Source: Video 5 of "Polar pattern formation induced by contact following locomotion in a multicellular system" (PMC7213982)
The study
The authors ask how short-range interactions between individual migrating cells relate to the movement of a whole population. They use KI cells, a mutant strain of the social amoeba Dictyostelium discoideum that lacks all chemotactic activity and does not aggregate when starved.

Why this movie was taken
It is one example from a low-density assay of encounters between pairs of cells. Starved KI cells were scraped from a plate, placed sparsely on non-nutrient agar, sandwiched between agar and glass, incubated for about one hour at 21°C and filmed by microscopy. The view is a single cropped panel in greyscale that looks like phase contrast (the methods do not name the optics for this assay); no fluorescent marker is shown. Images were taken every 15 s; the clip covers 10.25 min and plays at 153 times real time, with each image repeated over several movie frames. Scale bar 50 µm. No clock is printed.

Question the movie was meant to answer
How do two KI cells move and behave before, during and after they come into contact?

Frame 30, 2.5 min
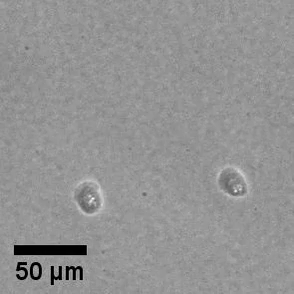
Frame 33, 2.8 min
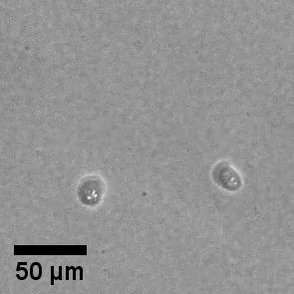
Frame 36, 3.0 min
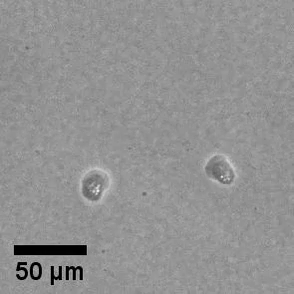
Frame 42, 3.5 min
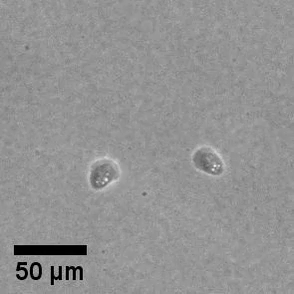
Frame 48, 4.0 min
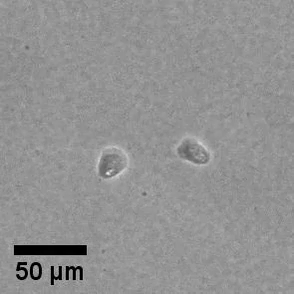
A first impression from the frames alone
The joined pair appears to retrace, in reverse, the track the partner cell laid down while approaching. The notes treat the pair's course after contact as spontaneous steering by the leader. Compared by eye across the contact sheets, the ground crossed by the leader, and then by the pair, overlaps the partner's earlier inbound track for roughly 50 µm. The offset looks like a few micrometres, well under one cell width. The gentle bend is shared: the partner swung from an oblique to a nearly level course around 4.0-4.6 min, and the leader makes the opposite turn at about the same place near 7.9-8.4 min. A stationary speck stays almost fixed, so drift cannot explain the overlap. Amoebae can leave adhesive or membranous material behind, and a cell pressed between agar and glass might leave a groove or fluid channel. Reuse of a trail could therefore guide cells that lack chemotaxis and add to contact following. It could also explain which cell leads: the one that emerges onto the other's fresh trail. The overlap holds whether the leader is the original other cell (if they swapped places) or the partner itself (if both reversed). Chance is a serious alternative, because the path is short and only mildly curved.

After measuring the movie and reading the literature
Amoebae reuse earlier cells' paths; cause unknown
In the one filmed encounter, two amoebae that cannot follow chemical signals swapped places and moved back along one cell's incoming path to within about 1 µm, and in one longer film of the same strain cells reused other cells' earlier paths, in both directions, more often than chance, but whether cells make these paths or follow marks already there is untested.

First, the missing tests. No movie shows a first crossing of fresh agar, no low-density mutant control exists in the set, and Video 4's drift (~7 µm over 2 h) was not corrected. Cause is therefore untested; path reuse itself is measured in one movie.

KI cells cannot chemotax, and the source paper explains their collective motion by contact following. In Video 5 two cells meet head-on and slide past each other; Fig. 4b confirms that the left cell becomes leader and the right cell turns and follows. The first reader saw the pair run back along the right cell's incoming path.

It does. In 12 of 12 images over 57.7 µm the pair's centroid is within 0.72 µm, and the leader's within 1.76 µm, of that line around a bend. The front is 2.8 µm off at the end, where the partner's sharper bend begins, so the most telling test lies beyond the clip. A swap puts the leader on that line for free. Real path segments from Video 4, started at the same place and heading, match the leader's fit 0.5% of the time, or 6.6% with heading tuned. One event, noticed afterwards, is suggestive only.

Video 4 is the independent test: one field of the same strain, two hours, 326 moving tracks, visibly bundled. Within 3 µm of a path laid 5-15 minutes earlier by another track, later cells are about twice as frequent as near shifted copies and lie along it (alignment 0.50 against 0.08). Parallel and antiparallel motion are both enriched, and alignment persists beyond an hour. The effect survives bootstrapping, restriction to single-sized objects and flatter background, and appears in 4 of 4 quadrants; scrambled tracks give almost none, planted retraces are detected. Antiparallel reuse after many minutes is not tail-following.

What guides the cells is open, and several measurements count against fresh trails. Cells do not prefer the younger of two paths (0.497). Reuse is weaker in the second hour (1.91 against 3.29). Headings align slightly with background streaks. No trail is visible. The decline with lag fits a fading trail, but drift would also cause it. Dictyostelium is reported to leave membranous trails under agar; scratches or relief would do equally well. The ground may have been crossed before filming.

In the parts read, the paper neither plots nor discusses path reuse, and its model has no substrate memory. The nearest known case is Myxococcus under glass; footprint memory is known in animal cells. What remains new is bidirectional path reuse by non-chemotactic Dictyostelium. The decisive experiment is fresh agar filmed from the first crossing, with the surface imaged.

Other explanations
1. Pre-existing static guides (scratches, wrinkles, fluid channels in agar or glass). For: cells choosing between two older paths show no preference for the younger (0.497, CI 0.46-0.53, 1,113 triplets, 194 new tracks); reuse lasts over 60 min; headings align weakly with background streaks (cos2 0.17 vs null 0.03±0.04). Against: the effect is as large in the flatter half of the background and falls with lag. That fall is weak evidence: Video 4 drifts about 5-6 px (~7 µm) over 2 h, uncorrected. ~50%.
2. Long-lived cell-made trail (groove, fluid track, membrane or slime). For: fall with lag; bidirectional; Dictyostelium is reported to leave membranous trails under agar. Against: no recency preference, no visible trail, reuse weaker in the second, more crowded hour. Not excluded, ~38%. For microscopy of bands cells had ~16 h on the agar, and for collisions ~1 h, so paths could predate either movie.
3. Chance in Video 5. A head-on meeting plus a swap starts the leader on the partner's line, so mainly the later bend is informative; 0.5% of start-and-heading-matched segments, 6.6% with heading optimised, do as well. Those segments come from a movie with path reuse, so they are not a pure null. ~30% for this event; cannot explain Video 4.
4. Drift or tracking artefact. Video 5 speck fixed by eye. Video 4 drift should blur rather than create overlap; scrambled control is near null, with a small residual density excess of 8-19%. <3%.
5. Tail-following, or the same cell under a broken track label. Adds at 1-5 min lag; a cell returning on its own path is not excluded. ~5% as the whole cause.

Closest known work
Nearest: PMC4881031 (opened): Myxococcus between gel and coverslip forge furrows lined with matrix and follow trails. Same: gel against glass, later individuals reuse tracks. Differs: bacteria; furrows imaged directly.
PMC8257581 (opened): motile animal cells leave long-lived footprints that shape later paths, including those of a second batch of cells. Differs: micropatterned surfaces; no Dictyostelium experiment in the passages read.
PMC12887596 (opened): Dictyostelium under agar leave membranous trails and migrasomes; no trail following in the passages read.
PMC13710842 (keyword passages): KI cells, pair collisions, clockwise bias, spirals; no trail or footprint passage found.
PMC3725511 (keyword passages): first KI band paper; no trail passage found.
PMC9091308 (abstract opening only): tumour-cell trails.
Left as new: measured bidirectional reuse of paths by non-chemotactic Dictyostelium in one movie; no paper reporting it was found in 7 searches of open literature.

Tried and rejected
Seeing a trail: difference after minus before the partner's passage shows only cells and halos. Visible background relief as full explanation: weak alignment, effect unchanged in the flatter half. Recency preference as proof of deposition: absent. Video 7 as tgrb1-null control: confluent, unusable. Speck drift number in Video 5: fit failed, judged by eye. Trail deciding which cell leads: one encounter, untestable. Stronger in the second hour, as accumulating trails might be: the reverse was found (1.91 vs 3.29), though crowding also rises. Drift correction of Video 4: needed, not done.

